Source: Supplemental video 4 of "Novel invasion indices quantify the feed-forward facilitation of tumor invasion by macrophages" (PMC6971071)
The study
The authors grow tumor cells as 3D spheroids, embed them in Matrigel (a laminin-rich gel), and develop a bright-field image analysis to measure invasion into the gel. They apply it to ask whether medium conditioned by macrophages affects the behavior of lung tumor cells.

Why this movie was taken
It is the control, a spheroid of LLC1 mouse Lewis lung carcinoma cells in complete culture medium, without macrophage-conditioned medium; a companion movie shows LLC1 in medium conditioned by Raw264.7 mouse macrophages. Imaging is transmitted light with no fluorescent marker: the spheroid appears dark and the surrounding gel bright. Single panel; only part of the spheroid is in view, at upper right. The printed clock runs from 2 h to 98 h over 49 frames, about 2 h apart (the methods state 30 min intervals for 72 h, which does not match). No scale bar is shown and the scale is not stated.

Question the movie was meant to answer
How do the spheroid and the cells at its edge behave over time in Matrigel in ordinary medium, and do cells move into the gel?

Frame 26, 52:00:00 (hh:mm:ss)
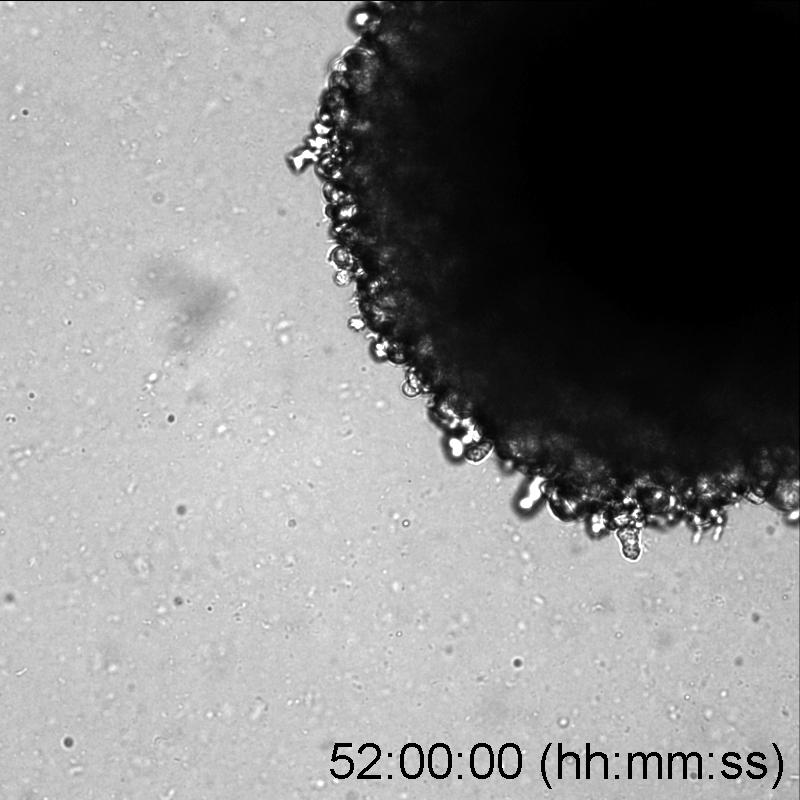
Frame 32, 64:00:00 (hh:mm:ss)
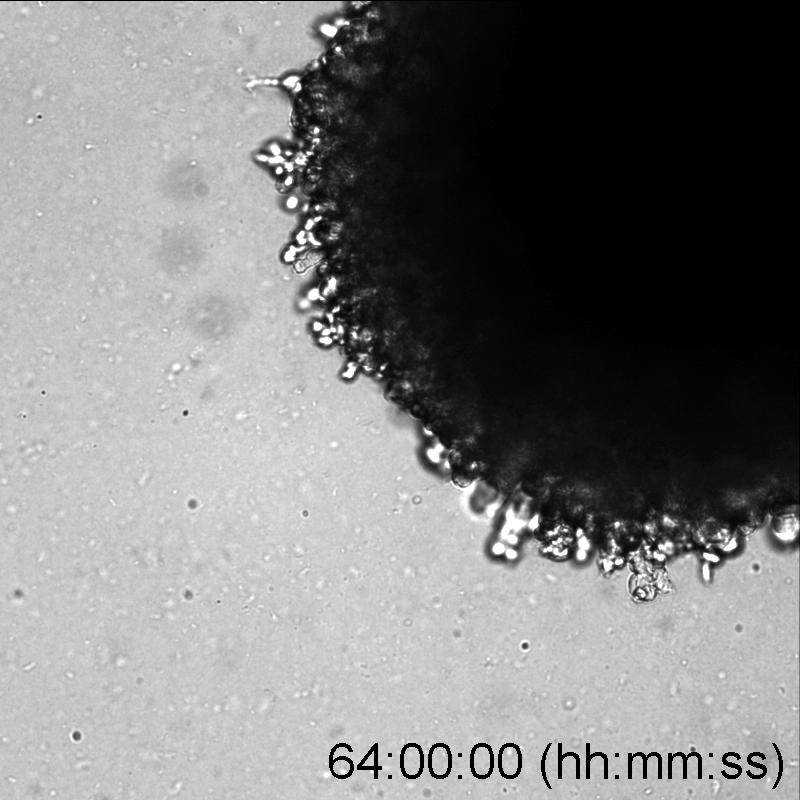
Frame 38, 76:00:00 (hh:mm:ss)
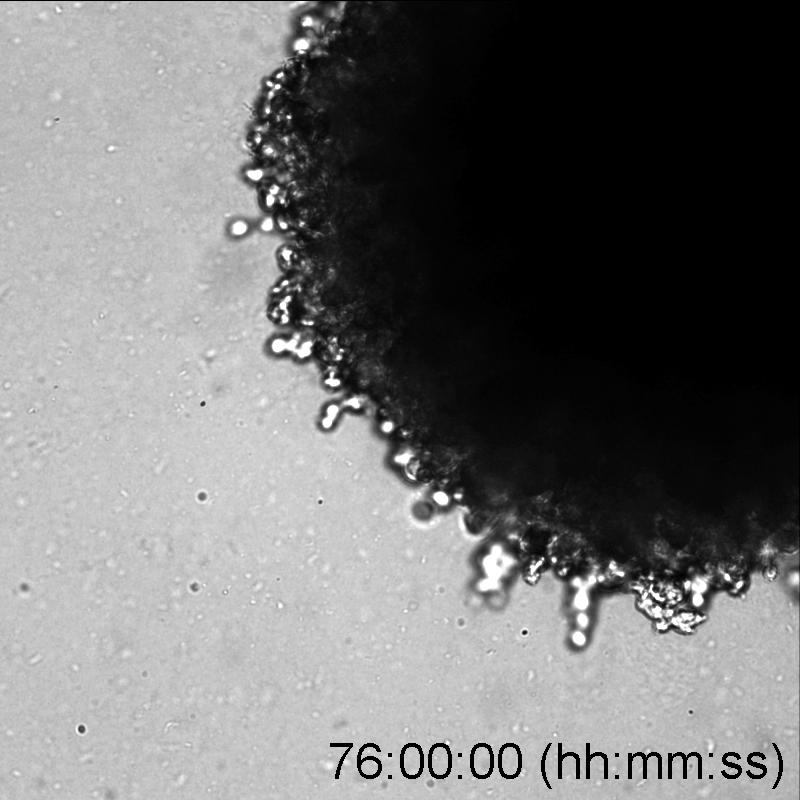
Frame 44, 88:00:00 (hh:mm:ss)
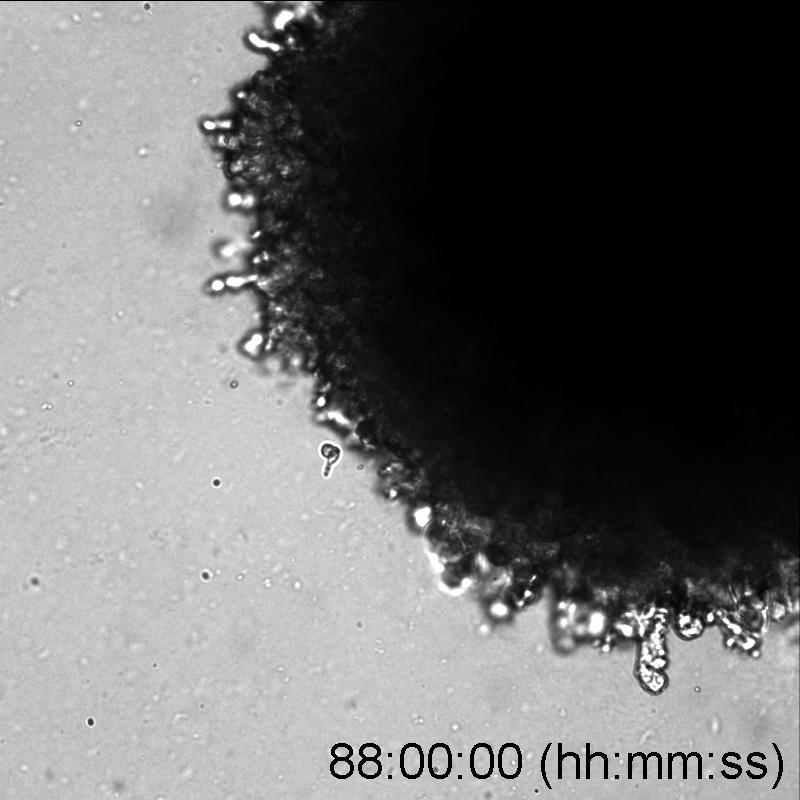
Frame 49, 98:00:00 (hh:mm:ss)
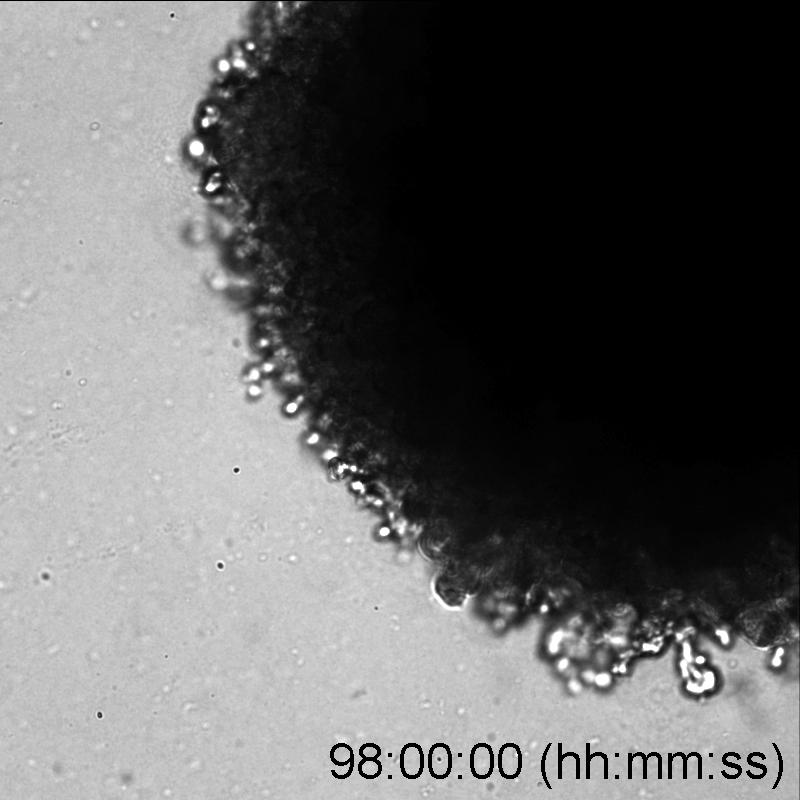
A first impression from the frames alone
Strand collapse may be a stalled tip overtaken by the growing margin, not a retracting strand. The notes describe strands as recoiling. In the contact sheets the tip of the lower-flank chain stays at nearly the same depth in the gel from about 58 to 70 h while the rim behind it moves outward, so the strand shortens mainly from its base. The single-file chain below holds similarly from about 72 to 80 h, with only a small backward shift. The column tip moves outward overall from 52 to 98 h, at a rate close to that of the margin. Because gel specks drift inward, a tip that stays put in the field is still moving outward relative to the gel. Inference: strands may seldom lose grip, and short strands in the control may reflect fast bulk expansion relative to tip speed. This would change how an area- or boundary-based invasion measure is read.

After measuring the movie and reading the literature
Short tumor strands mostly stall and are overtaken
In one lung tumor spheroid in ordinary medium, cell strands at the edge shortened mostly because their tips stopped while the growing edge kept advancing, and most backward tip motion was no larger than the inward creep of the surrounding gel.

What cannot be tested comes first. There is one control spheroid, one focal plane and one frame every 2 h. Grip on the gel, cell identity at the tip and the cause of gel movement are inferred, and an age-matched comparison with conditioned medium failed because the control has no lasting strands early.

The observation holds. The lower-flank chain reaches about y 572 at frame 30, slips back about 14 px and recovers to 578 by frame 34 while the rim fills in behind it; the single-file chain stays at 638-648 from frames 36 to 40. The column tip moves at 2.95 px/h against 2.55 for the margin.

Across episodes of shortening, base advance was the larger part in 13 of 15, 8 of 12 or 10 of 14, depending on how the base is defined, with pooled shares of 0.91, 0.88 and 0.77. A slightly different run gave 0.69 at the lowest, with an interval reaching 0.49. With a smoothed base, the margin moves at 2.6 px/h both when strands grow and when they shorten; the tip switches from +6.3 to -0.8 px/h. So the tip's stop starts the shortening, and steady bulk growth supplies most of the lost length.

Gel specks converge on the spheroid, falling off roughly with the inverse square of distance, which excludes stage drift. Measured against this gel, tips retreated more than 5 px in only 2 of 13, 3 of 11 or 2 of 12 episodes. Tips therefore mostly hold or advance in the gel.

Evidence against is real. By single 2 h steps, one base definition gives the base only 45% of shortening, and 38-44% of steps show tips retreating beyond the gel, though margin noise is 6.5 px. The column collapse at frames 37-38 looks like withdrawal. Merging strands inflate one base definition.

In conditioned medium the base share is not stable (0.32, 0.73, 0.47), but tips retreat beyond the gel in 7 of 11, 8 of 16 or 7 of 13 episodes. The method can thus detect retreat; a biological difference is only suggested.

The paper states that growth confounds length and that cells merge back, and Fig S3 shows core growth with little edge. Inward matrix movement and transient protrusions are known around other spheroids. What remains new is the tip/base/gel split in this one spheroid: a caution for boundary measures, and a modest extension of the paper's argument.

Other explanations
1) True recoil. For: 2-3 of 11-13 episodes retreat over 5 px beyond the gel; 38-44% of single shortening steps exceed gel drift by 3 px; the column tips collapse to a blunt cluster at f37-38. Against: pooled tip retreat is a minority share under all three bases. As main cause 0.15; as an occasional event, likely.
2) Measurement artefact: the base jumps outward when strands merge (96 degrees, f35-37, base +42 px). Real for the opening base, which gives 3.5 px/h in shortening against 1.8 in growth; the smoothed base removes the jump and still gives 0.77, 10 of 14. As main cause 0.1.
3) Cell exchange or loss of focus at tips mimicking a stall. Out-of-focus strands and cells are visible. Cannot be tested at 2 h in one plane.
4) Gel movement is stage drift. Rejected: motion converges on the spheroid and decays as about r^-2. Whether traction, gel uptake or breakdown causes it is untested.

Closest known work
Nearest: PMC13768457 (opened, passages only), MDA-MB-231 spheroids in basement membrane extract. Same: protrusions extend, retract and merge; ECM landmarks move toward the spheroid (mean 2.9 um/h). Different: other cells, and in the passages read no split of shortening into tip retreat and base advance.
PMC6971071 (source, opened): growth confounds length; cells merge back. No tip, base or gel tracking.
PMC7192581 (opened, passages only): inward collagen deformation, no outward deformation seen despite possible growth. Collagen, force measurement.
PMC6946139 and PMC7854660: abstract openings only.
Left as new: the tip/base/gel split of strand shortening in one LLC1 control spheroid.

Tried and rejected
The earlier claim that RCM shortening is 62% tip retreat is withdrawn: that share changes to 0.68, 0.27 or 0.53 with base definition, and some RCM tip losses are detachments. Age-matching failed: the control has 0 tracks of at least 4 frames in f3-20, and RCM after about f20 is too dense and leaves the field. Single-step analysis alone was rejected as too noisy and biased by selection. Stage drift was rejected. Micrometres were not used because the movie has no scale.

